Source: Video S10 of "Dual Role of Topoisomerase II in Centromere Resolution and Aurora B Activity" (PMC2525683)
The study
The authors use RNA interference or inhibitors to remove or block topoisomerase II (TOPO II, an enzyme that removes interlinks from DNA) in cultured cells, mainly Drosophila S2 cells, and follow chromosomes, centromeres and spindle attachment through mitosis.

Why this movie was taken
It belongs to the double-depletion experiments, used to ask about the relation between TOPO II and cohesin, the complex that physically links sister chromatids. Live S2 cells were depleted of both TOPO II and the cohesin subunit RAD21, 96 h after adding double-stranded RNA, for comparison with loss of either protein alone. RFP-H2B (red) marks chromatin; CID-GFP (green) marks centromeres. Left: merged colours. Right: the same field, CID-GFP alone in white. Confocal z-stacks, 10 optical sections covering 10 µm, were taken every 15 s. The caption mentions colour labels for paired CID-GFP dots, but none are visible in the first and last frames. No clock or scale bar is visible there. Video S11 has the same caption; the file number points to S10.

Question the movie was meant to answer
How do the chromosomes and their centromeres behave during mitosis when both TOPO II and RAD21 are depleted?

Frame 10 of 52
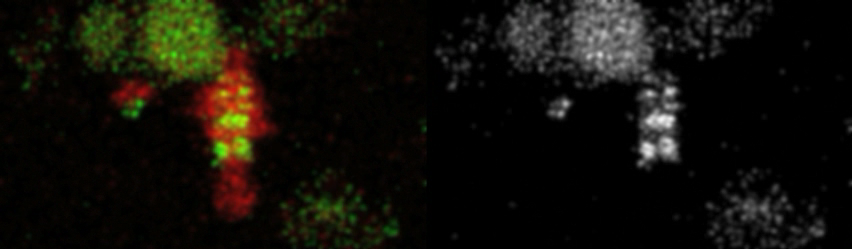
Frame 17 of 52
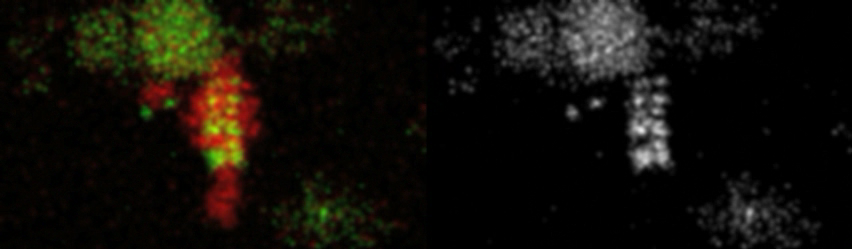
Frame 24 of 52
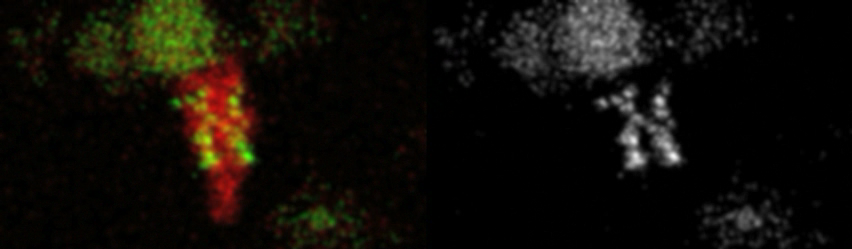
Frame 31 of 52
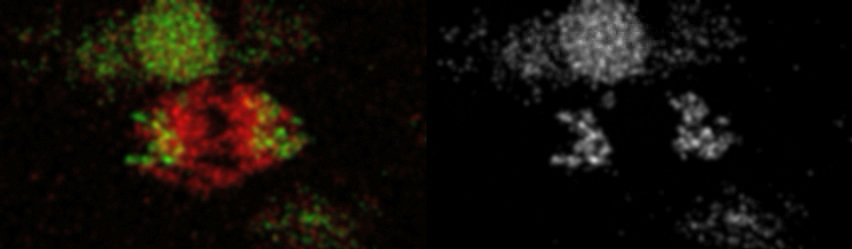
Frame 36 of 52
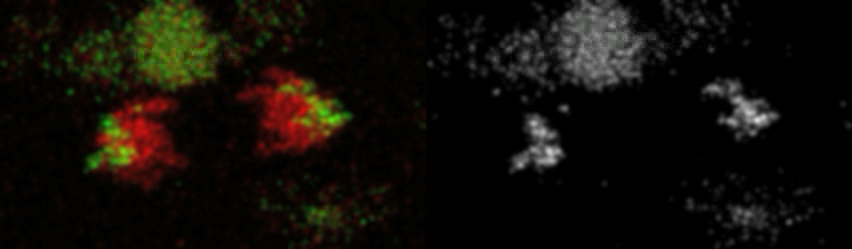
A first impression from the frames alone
The outlier's trailing centromere still moves inward while the plate's rows are already parting, then reverses. Seen: the two CID rows open from about frame 21, yet the trailing spot keeps approaching the plate until about frame 24. It then turns and moves poleward with its group. Inference: its link to the leading centromere may still have dominated after the plate centromeres began to yield, so this chromosome's release would lag by roughly 45-60 s. Anaphase release would then depend on the chromosome, as expected if DNA intertwines, rather than one enzymatic cohesin cut, set the timing. A late arrival may also simply need time for its kinetochore to switch direction.

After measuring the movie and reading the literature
Stray chromosome turns near the plate's fast parting
In one fly cell treated to remove topoisomerase II and cohesin, the rear centromere of a stray chromosome keeps moving inward while the plate's centromere rows begin to part slowly, and turns back within about half a minute of the plate's fast separation, so a late release of this chromosome alone is not established.

The control this question needs, an untreated late-arriving chromosome with marked poles and depth, is missing from the opened movies. Everything below concerns one outlier in one cell.

In this doubly depleted S2 cell one stray chromosome, with two CID spots, moves to the plate just as anaphase begins. The first reader saw its trailing spot still moving inward after the two centromere rows had begun to part, then turning back, and suggested a release 45-60 s late.

The motion is real. Relative to the row midpoint the trailing spot goes from 68.6 px at frame 19 to 47.6 px at frame 24, then out to 77.3 px at frame 29, while the row gap widens from 18.7 to 33.3 px by frame 24. Drift does not explain it.

The lag depends on what is timed. The rows open slowly from frame 19 (2.6 px per frame), then fast from 24.5 [23.75-25.5] (9.1 px per frame). Measured from the slow start, the reversal is about 75 s late. Measured against the near row's own acceleration, the lag is about 4 s in the field frame, 15 s in a two-break midpoint fit with overlapping intervals, and 26 s in a poorer one-break midpoint fit with separate intervals. So a lag up to about 30 s remains possible; a longer one requires calling the slow phase the plate's release.

One measurement favours the first reader. Video S11 is the same cell with the authors' labels; mapped back, the two outlier spots stay 25.0-28.5 px apart through frame 24, reaching 41 px at frame 26, while the rows part by 15 px. But the outlier was already stretched to a length the plate reached only at frame 23, so the slow opening may be stretch, not release (inference). A gradual start also occurs in one untreated and one TOPO II-only cell, though sampled more coarsely in the first and not monotonic in the second.

The mechanism is untested: depletion in this cell is unknown, so residual cohesin and DNA intertwines both remain possible.

Figure 5C shows this outlier, with zero time near frame 24 by eye; the passages read do not discuss reversal timing. Asynchronous sister separation is reported in Rad21-depleted human cells, and individual lagging kinetochores have been tracked.

A side issue: the authors label the two spots as two unresolved sister pairs. Their spacing and final opposite poles also fit two sisters of one bi-oriented chromosome; only the optical sections could decide.

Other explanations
1. Small outlier lag of 15-30 s from kinetochore switching or slack (about 25%). For: 1-frame and 1.75-frame lags in two of three fits; shallow motion between f24 and f26. Against: 0.25 frame in the field frame with overlapping intervals.
2. Outlier-specific late release of 45-75 s (about 12%; DNA intertwines as cause untested). For: the outlier's pair stays at constant distance for the 5 frames in which the rows slowly part. Against: the near row itself is not accelerating poleward in the field frame until 24.5, and no fit against near-row acceleration exceeds 26 s.
3. Drift or projection artefact (under 5%). Against: reversal present in field and midpoint frames; neighbouring nucleus centroid stays at 164-167 px over f19-29. z motion not excluded.
4. Spot identity swap (under 5%). Against: the spot is isolated outside the near row and the authors' labels follow the same track.
Separate from timing: the two spots may be two unresolved sister pairs (authors' label) or two sisters of one chromosome.

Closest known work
Nearest opened: PMC2525683 (source): same cell, same labelled spots; what is left is only the timing of the reversal against the rows, n = 1.
PMC1820851 (passages opened): Rad21-depleted human cells separate sisters asynchronously in anaphase. Same question of chromosome-specific timing; human, cohesin only.
PMC8668953 (commentary on Sen, Harrison et al., passages opened): individually tracked 'lazy' anaphase kinetochores in human cells; there lagging behind the cluster, here the trailing spot lies poleward of its row.
Abstract only: PMC6359495 (late alignment raises missegregation); PMC7886193 (Drosophila acentric sisters separate late without delayed cohesin removal); PMC2938479 (gradual separation with residual cohesion in yeast).

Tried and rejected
Upper-band row fits not used for timing: the incoming outlier contaminates them from f18. Row fits fail after f29; timing fits stop at f28. First S11-S10 scale match (1.7, NCC 0.92) replaced by 1.76 x 1.74 (NCC 0.966). S12 (RAD21 only) shows no metaphase plate or ordered anaphase in the frames viewed. The S2 outlier stays off the plate. S1 chromosomes are aligned before anaphase. A formal joint bootstrap of the lag was not run (call limit). The earlier draft claimed 'no measurable lag' at 80%; lowered because two of three fits give 15-26 s and the outlier's pair does not widen during the slow phase.

